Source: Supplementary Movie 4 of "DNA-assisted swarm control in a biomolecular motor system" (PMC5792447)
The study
The authors work in vitro, without cells. Microtubules polymerised from porcine brain tubulin glide, powered by ATP, over glass coated with recombinant human kinesin-1. Single-stranded DNA is attached to the microtubules, and the authors test whether it can be used to control how the filaments interact.

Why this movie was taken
It is the light experiment. Two populations carry complementary DNA strands containing azobenzene, whose shape, and so the strands' pairing, is designed to depend on wavelength (UV 365 nm or visible 480 nm). One population is labelled with TAMRA (red), the other with FAM (green); overlap looks yellow. Printed labels put rigid microtubules (polymerised with GMPCPP) on the left and flexible ones (polymerised with GTP) on the right; the supplementary description gives the opposite sides, so follow the labels. Epifluorescence, about 25 °C, scale bar 20 µm, played 100 times faster than real time. The file opens with a title card.

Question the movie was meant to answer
Does the wavelength of light affect how gliding microtubules are arranged and move relative to each other, and does filament stiffness matter?

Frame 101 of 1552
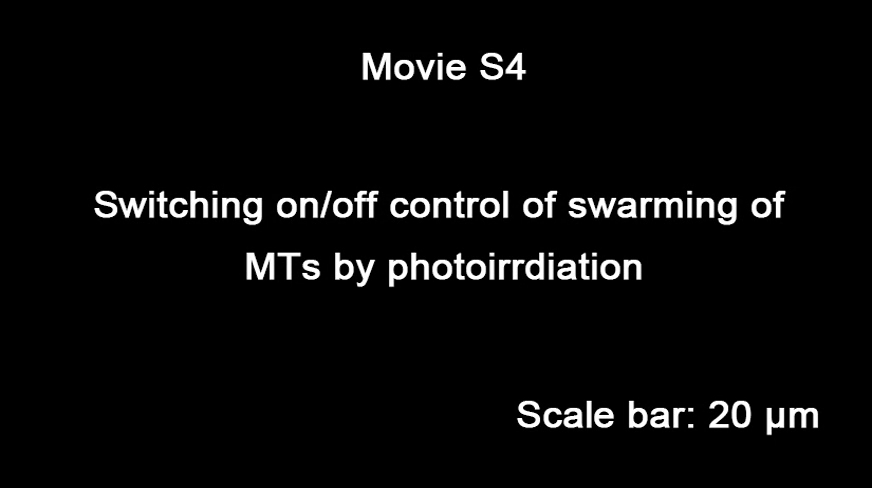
Microtubules here are driven by kinesin-1 motors fixed to glass: each motor hydrolyses ATP and steps toward the filament's plus end, and because the motor cannot move, the microtubule glides with its minus end leading. Normally such filaments move largely independently, and many cross one another when they collide. The attached DNA adds an adjustable attraction. TAMRA- and FAM-labelled microtubules carry complementary strands, so pairing should link one population to the other, while the motors supply the motion and the collisions that bring them together. In other azobenzene–DNA work, the trans form, favoured by visible light, stacks between bases and permits a duplex, whereas the bent cis form made by UV destabilises it. Light should therefore change the crosslinks without directly touching the motors.

Stiffness is the second variable. GMPCPP microtubules resist bending, so linked ones would probably run as straight bundles; GTP-polymerised ones bend more readily, so linked groups might curve or close into loops.

The system's state cannot yet be read, because this frame is only the title card and shows no filaments. Its wording, "switching on/off control of swarming", is the authors' claim; testing it requires mixed-label groups that form and dissolve with wavelength while gliding continues.

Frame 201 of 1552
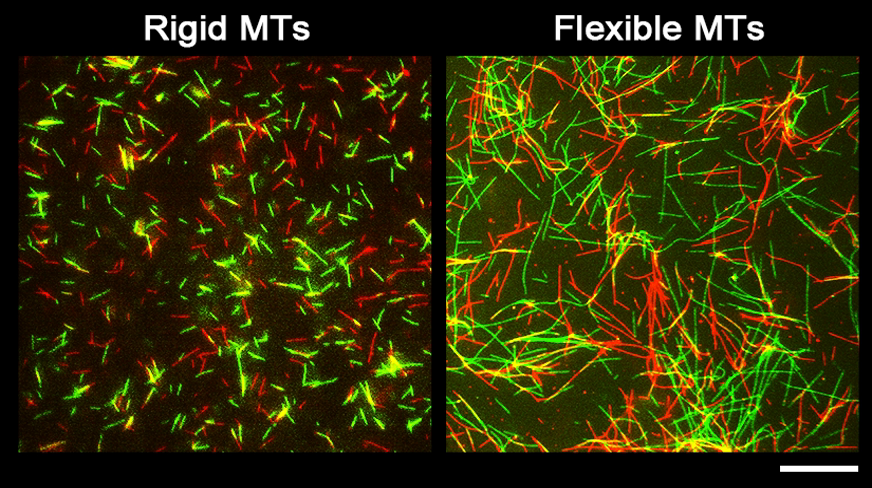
Under the UV card of cycle 1, most rigid filaments look unpaired. GMPCPP microtubules, only a few micrometres long and straight, lie in many orientations, mostly apart and carrying a single label, with a few small mixed clumps. That fits cis-azobenzene keeping the DNA strands from pairing, though without a visible-light state to compare, light cannot yet be credited.

The GTP microtubules are several times longer, visibly curved and far more entangled. TAMRA and FAM overlap at crossings and along some shared stretches; crossings need no DNA link, but the shared stretches could be residual pairing or chance alignment. Some fans hold mostly one label, which complementary pairing does not directly explain; crowding or collisions that align long filaments probably contribute. Length and density therefore differ along with stiffness, so any contrast between the two sides cannot be assigned to stiffness alone. Gliding cannot be judged from this single view.

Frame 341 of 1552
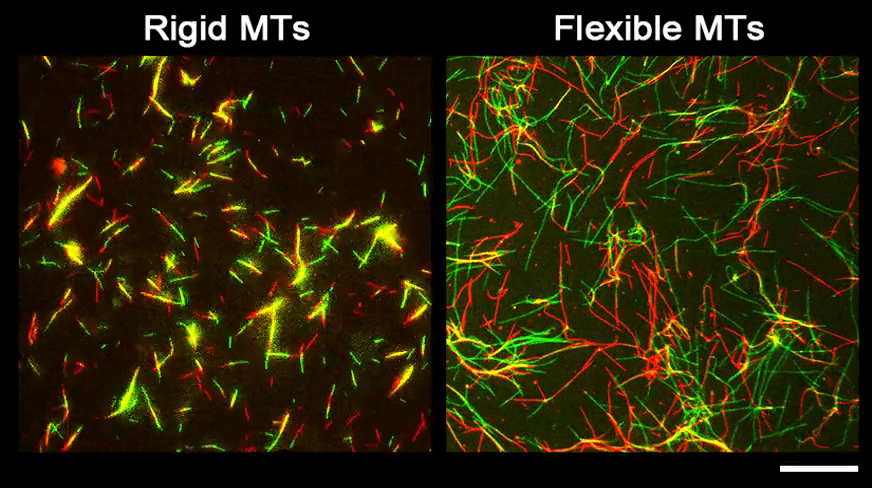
Rigid microtubules are associating into shared bundles while the kinesins keep driving them, even though the card placed this segment under UV. Scattered single filaments give way to fewer, longer groups with emptier surface between: separate objects fall by roughly 40%, and the share of labelled area carrying both TAMRA and FAM rises from about a quarter to a half. One straight bundle glides steadily along its own axis, which suggests similarly oriented filaments moving as one. Other groups splay, bend or rearrange, and many filaments stay single. Collisions probably bring filaments together, and any strands still able to pair could then hold them.

This is the opposite of what cis-azobenzene alone should give, so the UV card does not mark a stable unpaired state here.

The flexible microtubules keep much of their starting network. Their fans and bends creep slowly and evenly from one camera image to the next, and some filaments loosen and curve along the way. Motion is therefore limited, perhaps by entanglement, crosslinks or poor motor engagement, and no clear swarming appears. Stiffness still cannot be separated from length and density.

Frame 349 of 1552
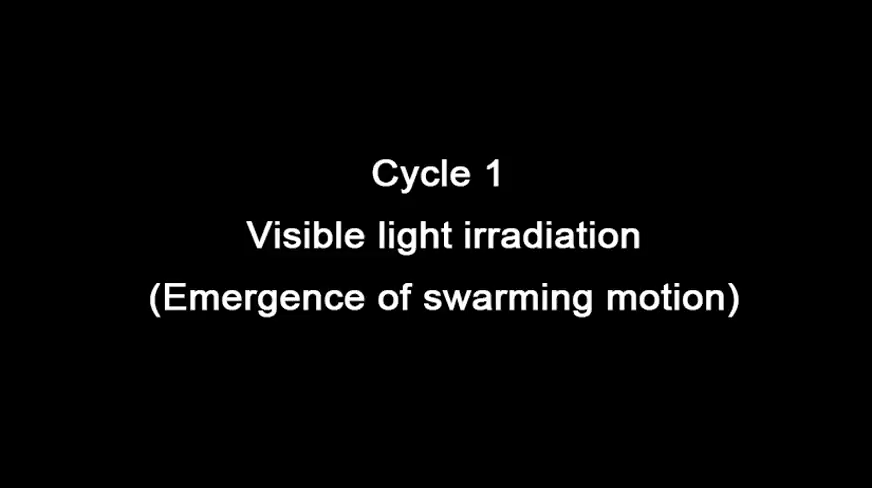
The microtubules reveal nothing new before the recording cuts to a card, because the last camera image is simply held; the stillness does not mean that gliding stopped. The card announces cycle 1 visible light, so the UV segment ends with rigid filaments already partly bundled.

That makes the rigid filaments' mixed TAMRA–FAM bundles a problem for a simple off state. Some azobenzene may have stayed trans, leaving enough duplexes to hold neighbours together, or bundles may form by collision or crowding without DNA. The blue light usually used to excite FAM lies close to 480 nm, so imaging itself might return some cis azobenzene to trans; this is a guess.

"Emergence of swarming" is the authors' label. Supporting it requires visible light to enlarge mixed, co-moving groups clearly beyond this partly bundled baseline, in both filament types.

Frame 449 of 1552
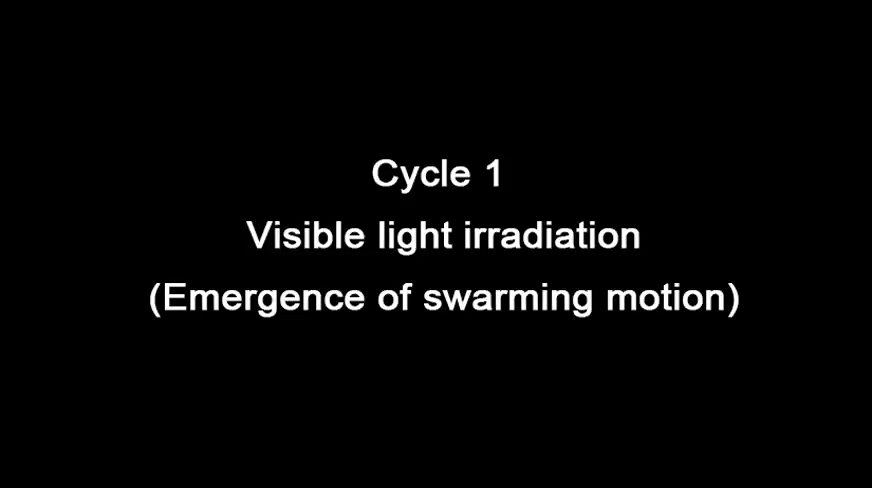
The microtubules cannot be followed here: the cycle 1 visible-light card stays up throughout, so nothing new is learned about DNA pairing, gliding or stiffness. Card time is also not necessarily experimental time. How long the filaments were irradiated between the UV segment and the next view is unknown, and any bundling in that gap would go unseen.

This matters for reading what follows. Switching azobenzene back to trans changes only whether the strands can pair; filaments must still be carried into contact by kinesin, so groups would probably grow over many collisions rather than appear at once. If mixed TAMRA–FAM groups are already large when the filaments return, the movie will show the result but not the assembly, and only growth within the segment would show visible light being followed by new capture.

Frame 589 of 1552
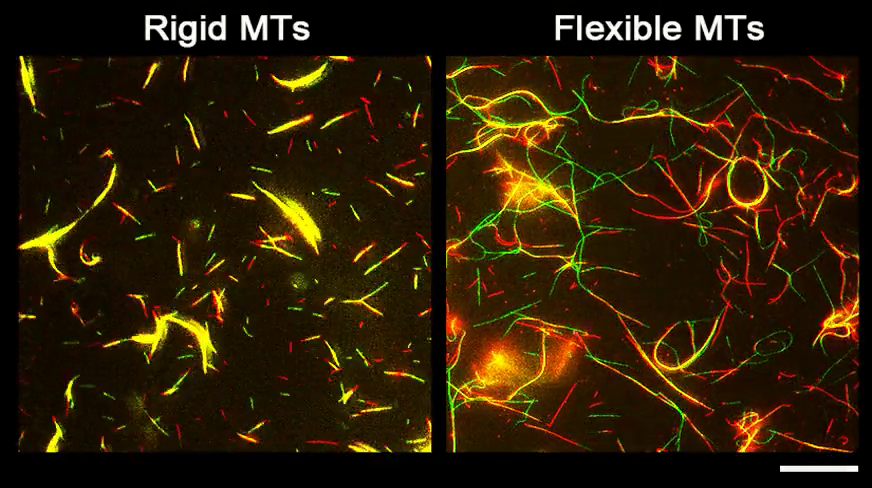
Visible light is followed by larger mixed TAMRA–FAM groups of rigid microtubules that keep gliding, which fits trans-azobenzene restoring DNA pairing. Thick bundles are already present when the filaments return, so some assembly was missed. One large bundle then travels roughly 35 µm, mostly along its long axis, and turns while holding together; others bend, and two neighbouring bundles appear to join into an arch. Their cohesion suggests that crosslinks outlast many kinesin steps. Capture is incomplete: many singly labelled filaments remain, and branched groups splay and rearrange, probably as filaments pull in different directions.

A small rigid ring also forms, then opens, weakening my first note's expectation of straight rigid bundles.

Among the flexible microtubules, a mixed closed ring about 11 µm across stays in place while its filaments circulate: bright and dim stretches of both labels move the same way round it, by about a quarter turn (roughly 8 µm), and a trailing curl is drawn into it. Kinesins are therefore driving linked filaments round a shared track. A nearby open bend curls further towards a loop. Easier bending could favour such curvature, although the ring predates this view. Most of the network only creeps, so entanglement or poor motor engagement still competes with DNA linkage.

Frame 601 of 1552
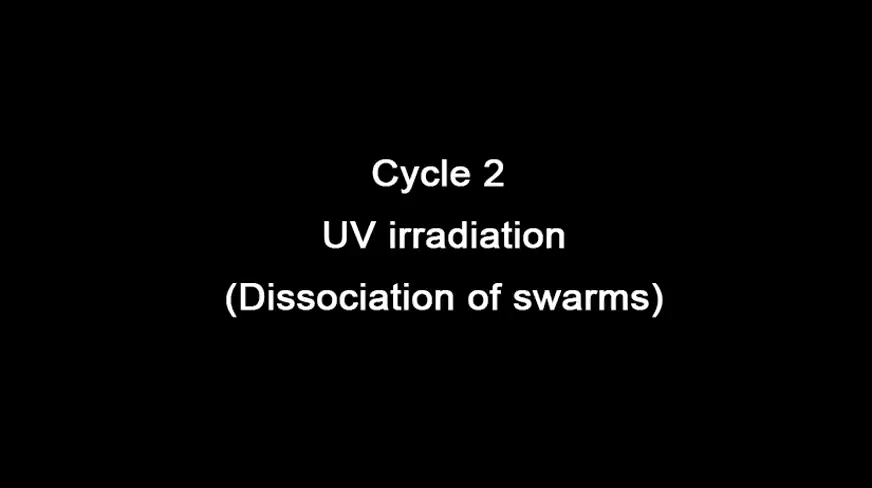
The microtubules show no linking or separation in this interval, because the last camera image is held until the recording cuts away. Visible light leaves thick mixed TAMRA–FAM rigid bundles among many single filaments, and flexible filaments in a closed ring, a half-closed loop and a tangled network.

The card announces UV for cycle 2, with "dissociation" again the authors' claim. This is a stronger test than cycle 1, whose UV segment did not begin with large bundles and even gained some. UV should now bend azobenzene inside existing duplexes and weaken them, but separation probably also needs kinesins to drive filaments apart, especially where neighbours point the same way. Loss of the DNA link should give more singly labelled filaments that still glide; bleaching or detachment would instead remove signal or filaments. If flexible loops persist, entanglement may be holding them. The irradiation time is not shown, so dissociation could happen unseen.

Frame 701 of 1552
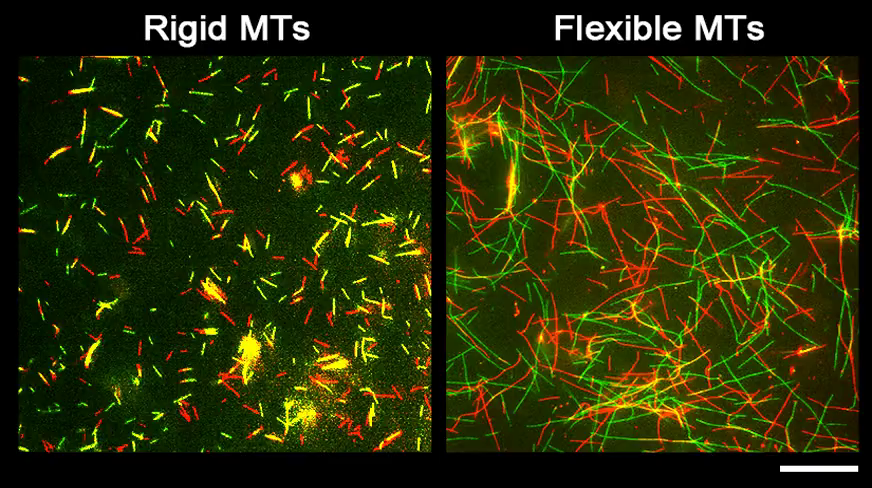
Both microtubule populations are mostly dispersed again under the cycle 2 UV card, as expected if cis-azobenzene weakens the duplexes and kinesins carry the freed filaments apart. The thick rigid bundles of the visible-light segment are gone, replaced by many short filaments in varied orientations. Filaments remain plentiful and both labels are still present, so wholesale detachment or bleaching is an unlikely cause. The separation itself happened unseen, and it is not certain that this is the same field.

Release is incomplete: rigid filaments keep compact mixed TAMRA–FAM clumps, some blurred and probably partly off the surface, and many short filaments still carry both signals, through residual pairing or channel overlap.

Among flexible microtubules, the closed ring and half-loop are no longer visible, and many filaments now lie singly labelled and fairly straight. That weakens my suggestion that entanglement alone held the loops, although one thick mixed bundle and dense crossings persist. Whether the filaments still glide needs later frames.

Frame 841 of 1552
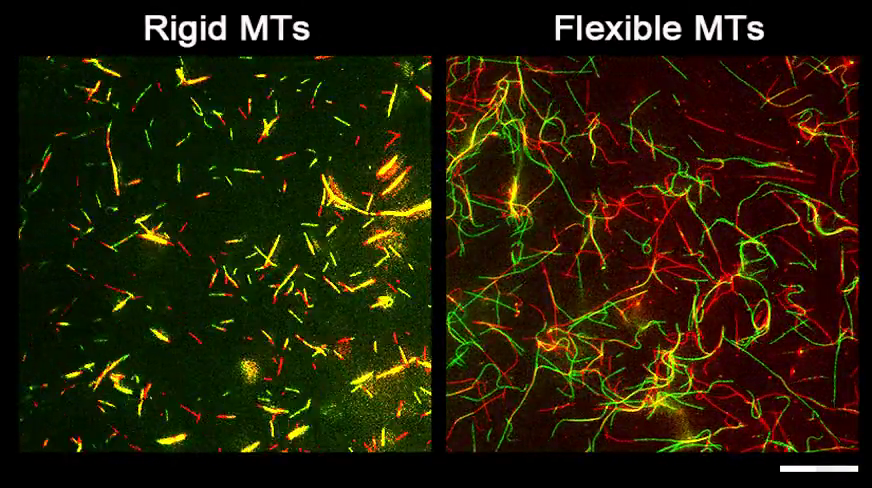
Kinesins are still driving the microtubules after the cycle 2 UV card, which answers my last question, but the filaments reassociate instead of staying dispersed. Rigid filaments change places throughout, and small groups merge near one side into a long, branched bundle carrying TAMRA and FAM, while many singles remain. Bundles thus grow after a UV card for the second time. Some azobenzene may have stayed trans or, as guessed earlier, FAM excitation may return cis strands to trans; collision-driven bundling without DNA remains possible. This segment therefore does not show a stable "off" state.

Flexible filaments hold a mostly straight network at first, then progressively bend into arcs and tangles, and mixed loops appear late. Kinesins pushing filaments that are held ahead by a crosslink, neighbour or pinned tip would probably buckle them this way. One dense mixed bundle stays nearly in place throughout, so it may act as such an anchor. FAM background also fades, perhaps through bleaching, so label balance here is unreliable.

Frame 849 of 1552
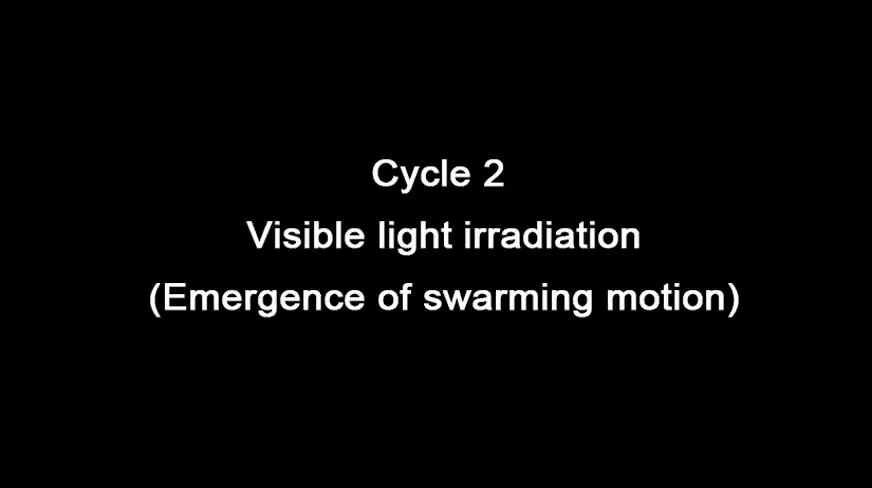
The microtubules are hidden by the cycle 2 visible-light card, and no further linking or release can be read from this interval. The UV segment therefore ends with rigid filaments already partly gathered: a long, branched TAMRA–FAM bundle and several thick mixed clumps among many singles. Flexible filaments end as arcs, tangles and a few mixed loops.

That is the baseline visible light must exceed. Since bundles grew before this card, more growth after it could simply continue the same collision-driven trend. A faster or larger rise in mixed, co-moving groups would favour trans-azobenzene restoring pairing, and a repeat of cycle 1's thick rigid bundles would show that the DNA links and kinesins survived a UV exposure. For the flexible filaments, new loops that circulate would be more telling than loops that merely persist.

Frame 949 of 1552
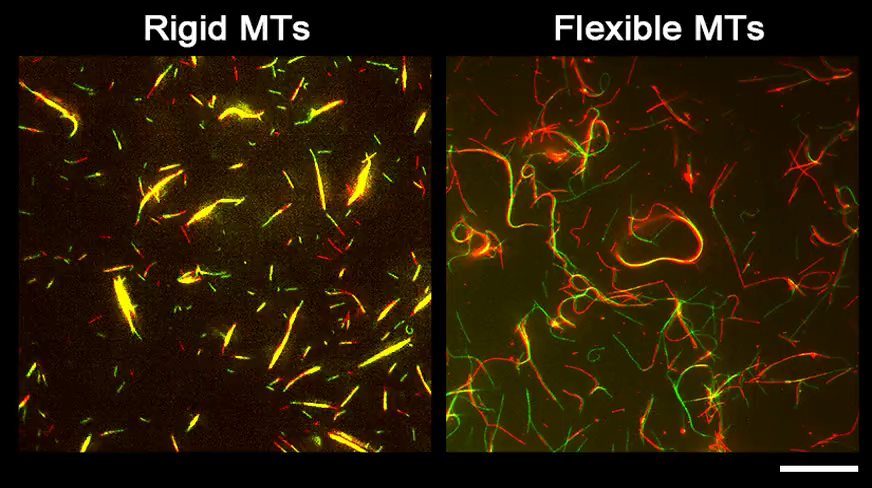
Visible light is again followed by pairing-like association: the rigid microtubules return as many separate, thick TAMRA–FAM bundles spread across the field, more than the one branched bundle and few clumps that ended the UV segment. Their tapered outlines suggest short filaments linked side by side in staggered register. This repeat of cycle 1 supports trans-azobenzene restoring duplexes, and suggests the DNA links survived UV. Assembly happened unseen, however, so continued collision-driven growth is not excluded. Short, singly labelled filaments remain common, so capture is still incomplete.

Flexible microtubules now share long, winding paths in which both labels run together. One mixed bundle curls into an almost closed, irregular loop roughly 22 µm across; on one side its path fades and blurs, so it is either still open there or lifted off the kinesin surface. Smaller rings lie nearby. Easier bending probably lets linked filaments follow a curving leader until the bundle can meet its own tail. TAMRA-rich fans persist, so part of the network looks tangled or stuck rather than paired. Whether these loops circulate, or bundles glide as units, needs later frames.

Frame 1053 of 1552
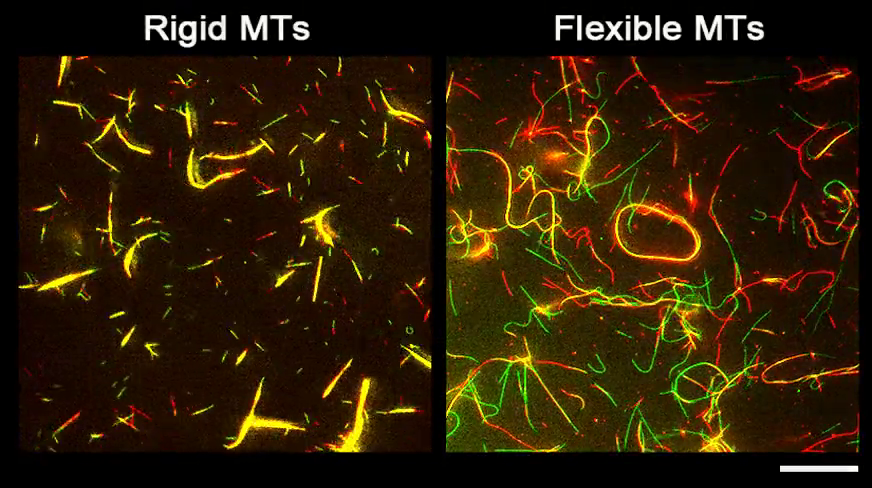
Kinesins now carry the rigid bundles as units, and collisions between them both join and split groups. Two mixed TAMRA–FAM bundles meet, link into a branched cluster and bend into an open hook, so crosslinks probably hold while motors pull the parts in different directions. Elsewhere a slender bundle touches a thick one, forms a Y, then slides on along its own axis and separates, leaving the thick bundle bent and more compact. Contact therefore does not guarantee lasting capture; poor alignment probably leaves too few duplexes to resist the motors. Many singles remain, and reshaping is clearer than further growth.

The flexible loop closes rather than shrinks. Its blurred side sharpens progressively, one way round from the free end, until a continuous oval about 22 by 14 µm remains; the bundle's leading part is probably advancing and settling onto the kinesins. Loose strands inside it shorten but persist. The front's advance fits circulation, though along most of the oval no travelling mark can be followed. Another round loop closes in the lower network, while fans persist. FAM brightening here is abrupt and uneven, so it should not be read as recruitment.

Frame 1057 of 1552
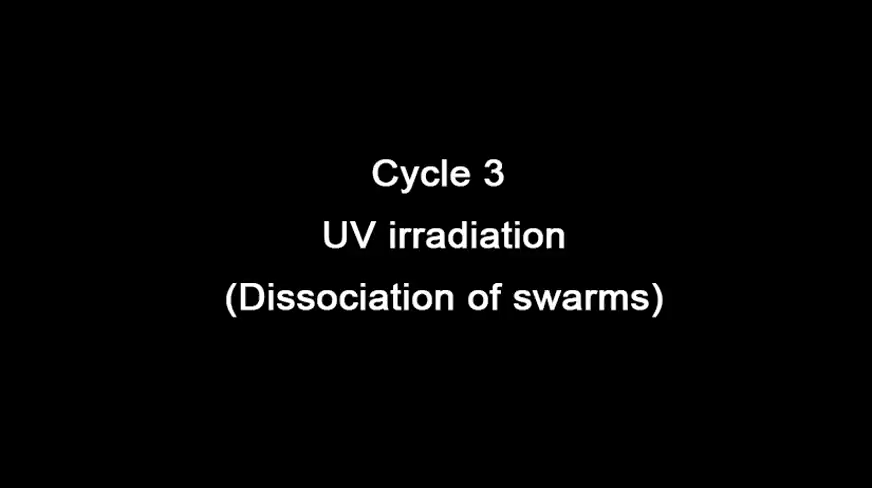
The microtubules go out of view at the cycle 3 UV card, so this interval shows no linking or release. Visible light ends with rigid filaments in thick, branched or hooked TAMRA–FAM bundles among singles, and flexible filaments in a closed oval, smaller loops and long winding mixed paths.

The oval is a useful test for UV. If DNA pairing holds its filaments on a shared curve, weakened duplexes should let kinesins drive them off along tangents, so the loop would fray and open; a loop held by tangling could persist. One tiny ring, about 2 µm across and mainly FAM-labelled, lies among the rigid filaments, so curling there may not need pairing between populations.

Because bundles regrew during both earlier UV segments, the first view after this card should best show release. Dispersal here would make a second large-bundle-to-dispersed transition, strengthening the case for reversibility.

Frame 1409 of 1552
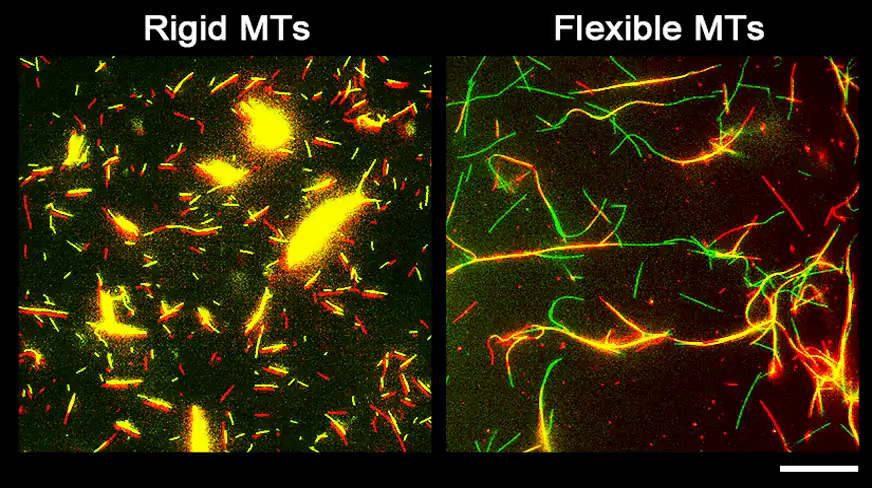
UV in cycle 3 is followed by a third dispersal, and the visible-light card after it by the largest associations so far. When filaments return under UV, rigid microtubules are mostly short, separate and singly labelled, with only a few blurred clumps. Gliding continues and small groups regrow: separate objects fall by about a fifth, and several bundles join into one arched mixed bundle roughly 15 µm long. Release is therefore repeatable, but regrowth under the UV card recurs too.

The flexible filaments' closed oval is gone, as expected if its links were released, though this may be another field. Curved mixed stretches and tangles persist; a hooked bundle rounds into a small loop that then comes apart, while another bows into a broad arch.

A cycle 3 visible-light card follows. Rigid filaments then form a tapered mass about 27 µm long and rounder clumps whose glow suggests stacking above the glass, although strong display contrast exaggerates their thickness. Assembly went unseen. Short filaments remain abundant; their TAMRA and FAM images are briefly offset the same way, so such doublets do not prove pairing. Long flexible mixed bundles feed a curled tangle, while many FAM-only filaments lie free. Flexibility therefore permits loops without guaranteeing them.

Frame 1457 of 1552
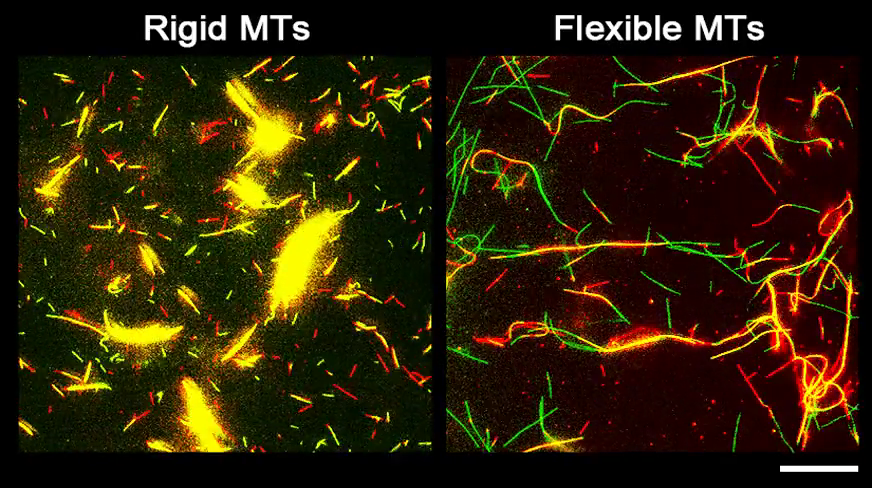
Kinesins keep moving the rigid bundles as cohesive bodies while they exchange members. The largest TAMRA–FAM mass slides roughly 10 µm and swings its long axis without breaking up, so enough of its filaments must reach motors, with crosslinks probably carrying any stacked above. A slender bundle lines up end to end with it, almost touching. The branched clump becomes a smooth crescent: a small bundle joins one end and its side branch is lost. Another mass gains a projecting arm. Many singles still glide free, so capture stays selective.

Flexible filaments rearrange steadily through the interval. One long mixed bundle shifts along its axis, and the crowded tangle opens into a broad loop with a tight coil beside it. This fits motors pushing linked, bendable filaments against points that yield slowly. Associations persist in both populations, as expected under the visible light named on this cycle's card.

